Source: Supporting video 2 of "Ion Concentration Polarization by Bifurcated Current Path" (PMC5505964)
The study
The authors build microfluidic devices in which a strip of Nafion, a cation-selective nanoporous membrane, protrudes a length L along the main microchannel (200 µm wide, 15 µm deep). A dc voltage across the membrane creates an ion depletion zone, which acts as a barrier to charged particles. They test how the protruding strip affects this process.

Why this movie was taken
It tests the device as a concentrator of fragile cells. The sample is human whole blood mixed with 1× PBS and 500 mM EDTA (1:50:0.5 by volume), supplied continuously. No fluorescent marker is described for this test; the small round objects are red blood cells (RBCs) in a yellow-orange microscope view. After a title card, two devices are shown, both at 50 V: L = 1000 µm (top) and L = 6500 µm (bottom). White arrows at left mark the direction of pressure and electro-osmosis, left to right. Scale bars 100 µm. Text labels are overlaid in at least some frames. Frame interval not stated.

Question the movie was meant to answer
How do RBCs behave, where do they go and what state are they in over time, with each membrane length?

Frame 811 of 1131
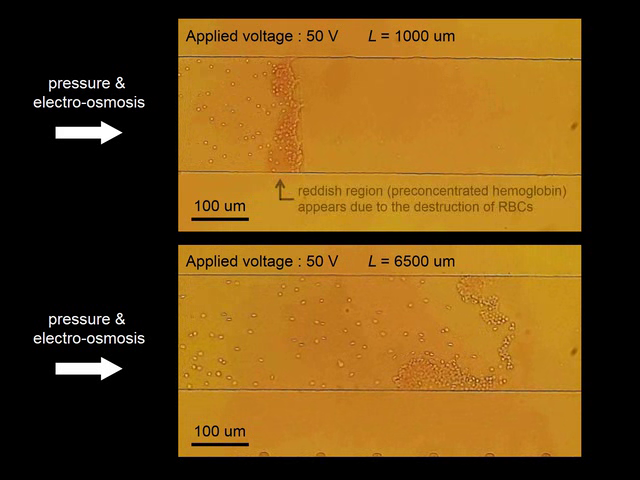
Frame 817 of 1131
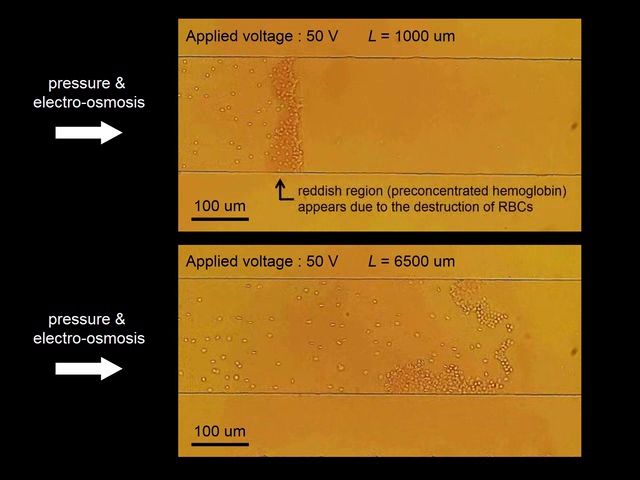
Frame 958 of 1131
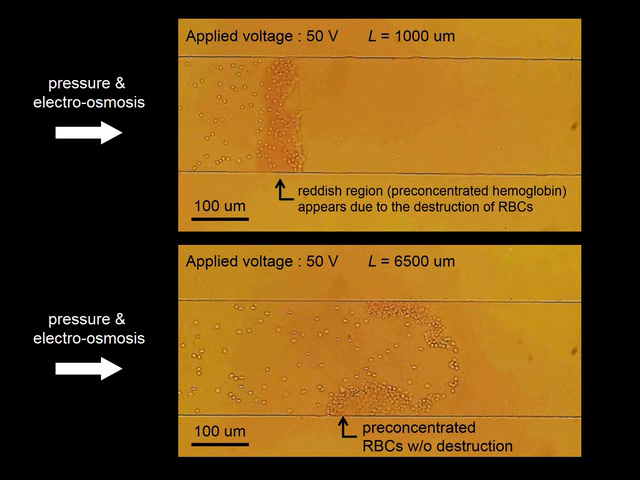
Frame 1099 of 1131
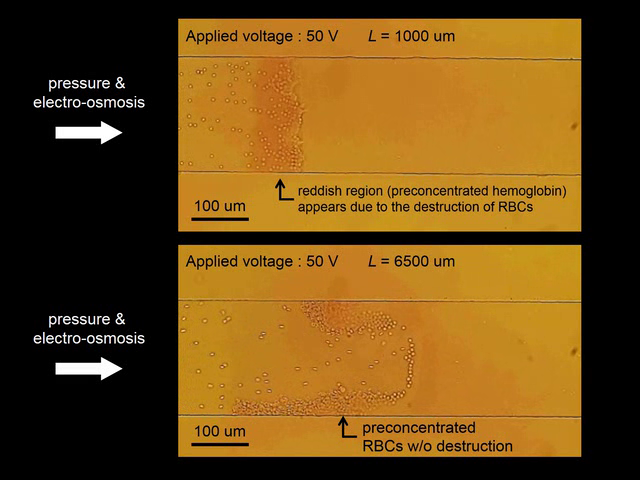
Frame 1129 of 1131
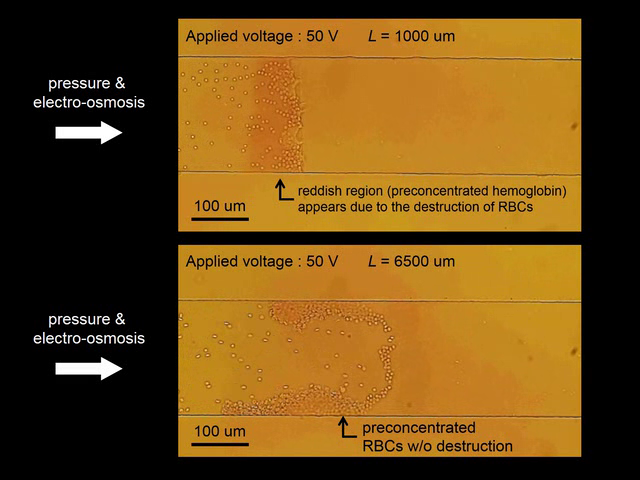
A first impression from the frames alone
Haemoglobin-like pool thickens as a fairly even slab with a defined upstream edge. Seen: the membrane-side edge stays at the tip while the tinted zone thickens from about 50 to 80-85 µm, looks fairly uniform, and keeps a defined upstream boundary against incoming flow. Known: a charged species trapped between flow and a field gradient can fill a plateau zone that lengthens as more arrives, as in isotachophoretic stacking; simple diffusion gives a graded edge. Inference: released haemoglobin may have reached a plateau concentration, so zone thickness would record cumulative lysis. Plasma proteins could be stacked unseen next to it.

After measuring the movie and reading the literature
Red pool grows thicker, not redder
In the one device filmed, the red pool at the end of the short membrane strip (named by the authors as haemoglobin from burst red cells) spreads upstream as a slab with a fairly sharp front and a colour that does not deepen, and arriving cells slow down as they approach that front.

What cannot be tested comes first. There is no spectrum, no field measurement, no change of cell load and only one device, so the pigment's identity and the cause of the plateau rest on inference.

In the short-strip device (L = 1000 µm) cells burst at the strip's end and a red pool appears. The first reader saw it thicken rather than redden. The pixels confirm this. From frame 820 to 1120 the tip-to-front distance grows from 49 to 86 µm. Measured over frames 880-1120, the front advances in 14 of 14 strips, while the level just behind it rises significantly in 0 and falls in 3. A step describes the edge better than an exponential or ramp in nearly every strip, and cell-free profiles aligned to the front superimpose, with a front ~15-20 µm wide that does not broaden. Exposure, drift and clipping do not explain it. "Fairly even" needs a limit: deeper pixels are slightly darker in 14 of 14 strips, and the last ~30 µm is packed with cells.

Cells add a second sign. They arrive at ~5.5 px per 2 frames and slow near the front, which they did not do at that distance before the slab formed. Crowding is not the whole reason: among isolated tracks, slow ones were 1 of 25 far upstream, 25 of 42 just ahead of the front and 28 of 28 inside. A stronger field in the slab, pulling negative cells back, is the simplest reading, but drift to a wall is not excluded. Few slab tracks run backward (2-9 %), so large recirculation is unlikely.

The measurements also cut against a strict isotachophoretic plateau. The level sags in most strips, cells inside the slab speed up with time, and haemoglobin carries little charge compared with the salt. A steady source behind a self-sharpening front may suffice. Roughly, the arriving cells can supply the pigment within twofold (textbook cell content), so thickness as a record of lysis is plausible but unproved. That an invisible zone runs ahead of the tint is only a hint: for isolated cells the lead grows only in the last window, and the long-strip control failed.

The paper names leaked haemoglobin, and Fig. 6a shows red filling the upstream view at 50 s, but I found no profile, growth or speed in it. Growing plugs at Nafion junctions are known (PMC5739909), and Video 1's unclipped dye plug also lengthens at near-constant brightness. What is left is a label-free instance of a known kind. Varying cell load, 415 nm profiles and labelled albumin would decide the mechanism.

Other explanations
1. Steady release behind a moving front, with no saturation limit: ~40 %, counted inside the best explanation. For: arrivals are steady, 77-97 per ~100 frames. Against: front speed varied about twofold (0.07-0.14 µm/frame) with little change in level.
2. Vortex-mixed pool: ~15 %. For: the paper invokes vortices at the strip end. Against: backward tracks in the slab were 9 % of 321, 4 % of 424 and 2 % of 899, and mixing alone would not keep a front sharp.
3. Pigment already in the sample, stacked from upstream: ~10 % as main source; never measured. The rough budget does not need it but cannot exclude it within twofold.
4. Colour from packed cells or ghosts: ~8 %. Against: cell-free pixels show the same profile. For: packed material dominates at the tip.
5. Display, codec or exposure artefact: <3 %.
For the slowing alone: crowding is now less likely (~15 %), since isolated cells slow in the same place; drift of cells towards a wall is not excluded (~20 %).

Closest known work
Nearest opened: PMC5739909 (excerpts). ssDNA at a Nafion junction forms a band nearly equal across the channel that grows from the depletion boundary upstream, and focused molecules distort field and flow. Same: growing plug and field feedback. Different: labelled ssDNA/BSA in 0.1x PBS, no lysis; its BSA formed unstable bands with protrusions; no flat level along the channel or thickness law in the parts read.
PMC5505964 (source, opened): names the haemoglobin pool only.
Seen in search only: PMC5585209, PMC7690402 (on-chip isotachophoresis), PMC13702527 (protein absorbance at a Nafion preconcentrator).
Plateau-mode isotachophoresis, with zone length set by load, is established knowledge. Depletion-zone isotachophoresis and electroneutrality-limited preconcentration are recalled from memory and were not retrieved.
Left as new: a label-free measurement, in 1 device, of thickness growing at non-rising colour with a front of constant width, and cell slowing that moves with it.

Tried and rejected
First cell detector missed almost all cells, replaced. First Video 1 bands misplaced, corrected. Early absorbance integrals infinite from black overlay pixels, and edge fits before frame ~720 worked in only 3-4 strips; not used. A fixed speck at x ~50-60 px gave stationary tracks, removed. Arrivals in the last bin undefined, extrapolated. L = 6500 µm cell-speed control failed on false stationary detections, and no clean absorbance baseline was possible there. Crowding as the sole cause of slowing: tested with isolated cells and not supported.

